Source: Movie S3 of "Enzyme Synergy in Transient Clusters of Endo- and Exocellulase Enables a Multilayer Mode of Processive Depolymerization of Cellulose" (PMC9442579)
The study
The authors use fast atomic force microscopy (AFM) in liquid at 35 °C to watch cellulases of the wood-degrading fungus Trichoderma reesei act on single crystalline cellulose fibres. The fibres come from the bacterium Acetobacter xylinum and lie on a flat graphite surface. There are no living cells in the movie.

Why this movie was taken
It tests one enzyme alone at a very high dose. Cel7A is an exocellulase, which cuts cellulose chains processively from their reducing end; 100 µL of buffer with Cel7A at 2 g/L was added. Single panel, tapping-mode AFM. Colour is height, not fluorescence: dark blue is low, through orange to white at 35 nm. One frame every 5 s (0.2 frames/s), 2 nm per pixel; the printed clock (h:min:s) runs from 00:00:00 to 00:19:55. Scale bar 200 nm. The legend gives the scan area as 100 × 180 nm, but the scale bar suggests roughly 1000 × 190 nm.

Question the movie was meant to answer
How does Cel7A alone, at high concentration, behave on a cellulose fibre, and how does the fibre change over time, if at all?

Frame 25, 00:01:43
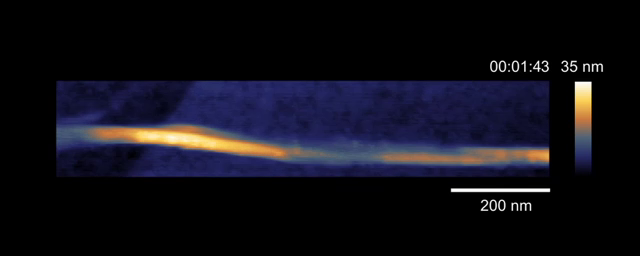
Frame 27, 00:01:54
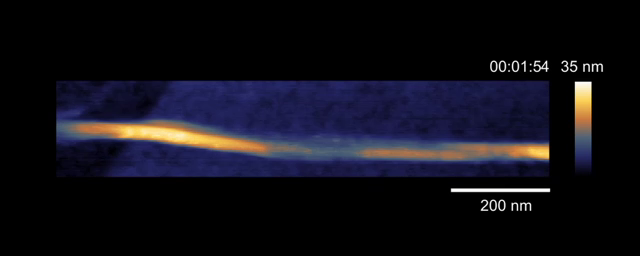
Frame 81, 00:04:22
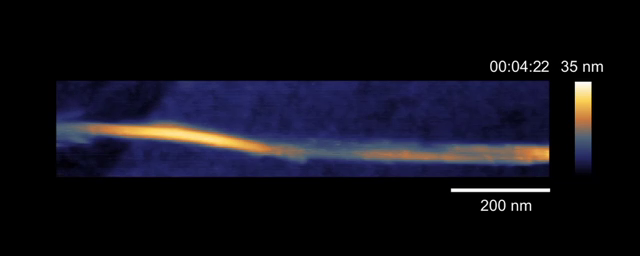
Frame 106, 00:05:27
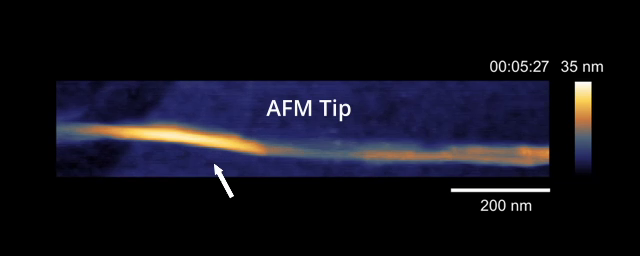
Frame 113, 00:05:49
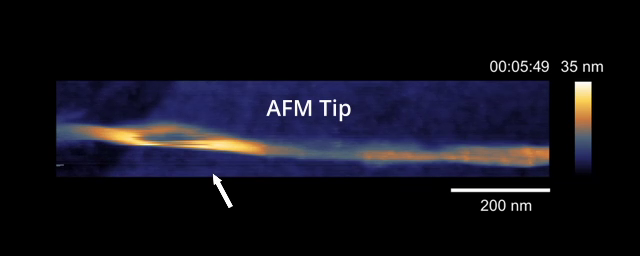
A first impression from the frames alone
Large bodies travel forward as coherent platoons, apparently without losing the speed of a single enzyme. Frames: two swellings, up to about 6 nm above the crest, slide one after the other along the same flank at about 3-5 nm/s. The second (low on the flank by 04:00) continues past the end of the tall stretch into the low middle (04:22-04:33). The graphite edge stays still. Established knowledge: single Cel7A moves at a similar speed and tends to jam behind stalled molecules, so dense clusters should be slow, fixed or dissolving. Inference: either most members move together on parallel chains with little obstruction, or the swelling is not a crowd but a travelling twist, buckle or blister of a loosened microfibril driven by enzymes at its front. The background does not explain how a multi-enzyme body can keep single-enzyme speed.

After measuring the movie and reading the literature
Moving lumps leave the cellulose fibre narrower behind
Two lumps crossed one cellulose fibre in the same direction at about the speed of a single enzyme, and the fibre was narrower where each had set out, so they may carry loosened cellulose as well as enzyme, but the movie cannot prove it.

What cannot be tested comes first. The movie has one fibre, two bodies, no reversed scan, no buffer or inactive enzyme, and no channel that separates enzyme from cellulose. Cause and content are therefore inference.

The motion is real. After pairing duplicate frames and checking that the graphite edge is still, 2 of 2 bodies cross the tall stretch in the same direction at 3.84 +/- 0.32 and 3.87 +/- 0.32 nm/s. The second leaves a remnant that crosses the low middle at 3.03 +/- 0.22 nm/s, after losing most of its bulk. Single Cel7A is reported at about 3 nm/s, or 3-7 nm/s by AFM, so the speed match holds.

The first reading missed a wake. Where body 1 set out the fibre narrows from 32.4 to 25.9 nm and from 33.1 to 27.6 nm, and stays narrow; cross-section falls in 3 of 3 bins under every normalisation tried. Two of these three steps exceed all 340 control steps elsewhere on the fibre. Body 2 starts near the ledge that body 1 left; the fibre there narrows from 44.8 to 38.3 nm. But its cross-section drops clearly in only 1 of 4 bins and partly recovers within a minute, so settling or rolling of the fibre may contribute.

My preferred reading is that the lump is partly cellulose: a loosened strip of the flank gathered up with bound Cel7A. Then only enzymes at the front need to run freely, which would explain the speed. The obvious test, that the lump holds what the flank lost, does not support it: for body 2 the lump exceeds the loss and the two do not grow together (r = -0.30, 7 scans); for body 1 the loss exceeds the lump. I therefore give it only 40%.

A pure crowd of enzyme and a piece dragged by the tip remain open. Extra volume in body 2 favours the crowd; the later tearing of this same stretch, which the authors blame on the tip, favours the tip. Equal speeds and quiet scan lines are weak arguments against it.

The source paper already reports both bodies as larger, mobile, hydrolytically non/barely-active enzyme aggregates. In what I read and viewed it gives neither speed nor wake. The nearest outside paper is PMC4828794, where jammed CBH I peels microfibrils with peaks of 11-24 nm. Left as new are the speed and the narrower fibre behind the lumps, worth checking in the raw height and amplitude data. Other movies could not test repetition.

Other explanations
1. Mobile crowd of Cel7A, the authors' reading (about 25%). For: very high dose, single-enzyme-like speed, one direction; body 2 adds volume that the wake does not supply. Against: a barely active crowd should not leave the fibre narrower within seconds.
2. Tip drags a loose piece, or rolls the fibre (about 25%). For: the fast scan seems to run along the fibre; the authors blame the tip for removing the same stretch later; cross-section partly recovers behind body 2. Against: row noise is not raised during the bodies; two bodies share one speed. Untested, as no reversed scan is shown.
3. Active multilayer digestion by Cel7A alone (about 10%). For: unaccounted loss behind body 1. Against: partial recovery behind body 2; the body 1 loss looks fast (my estimate: about 10,000 nm3 in 17 s needs about 250 enzymes at 7 per s, with apparent volume possibly inflated several fold).
4. Drift, repeated frames or display scaling as the cause of the motion: excluded.

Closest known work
PMC9442579 (source; opened by keyword): same bodies, called mobile inactive aggregates; speed and wake not measured in what I read.
PMC4828794 (opened by keyword; nearest outside paper): CBH I on pretreated cellulose; microfibrils are peeled off by jammed enzymes, peaks 11-24 nm high, enzymes move at about 3 nm/s. Same: lumps of similar height and peeling. Differs: lumps are linked to a halt; no travelling lump in the passages read.
PMC8390518 (opened by keyword): single Cel7A moves 3.24 +/- 2.68 nm/s over about 39 nm; cites 3-7 nm/s by AFM and traffic jams. Same: speed. Differs: single molecules, shorter runs.
PMC4682103 (abstract only): Cel7A works against 20 pN loads. Igarashi 2011 (traffic jams) was not available; known only as cited.
Left as new: the measured speed of the two lumps and the narrower fibre behind them.

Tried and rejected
The volume balance for body 2 looked even in raw data but failed after gain correction; dropped as support. A claim that the wake cross-section stays down is kept only for body 1 at 60-150 nm; it partly recovers elsewhere. Whole-fibre edge kymographs were noisy. The first height inversion used the wrong top of the colour bar. A step test with a time-shifted null was uninformative, as the body enters the windows. Control steps in a check overlap and lie on lower parts of the fibre, so they are a soft null. The lag correlation is dominated by the two bodies on the tall stretch. S4 kymographs: memory failure, then contaminated. The tip-phase bulge was too ragged for a speed.

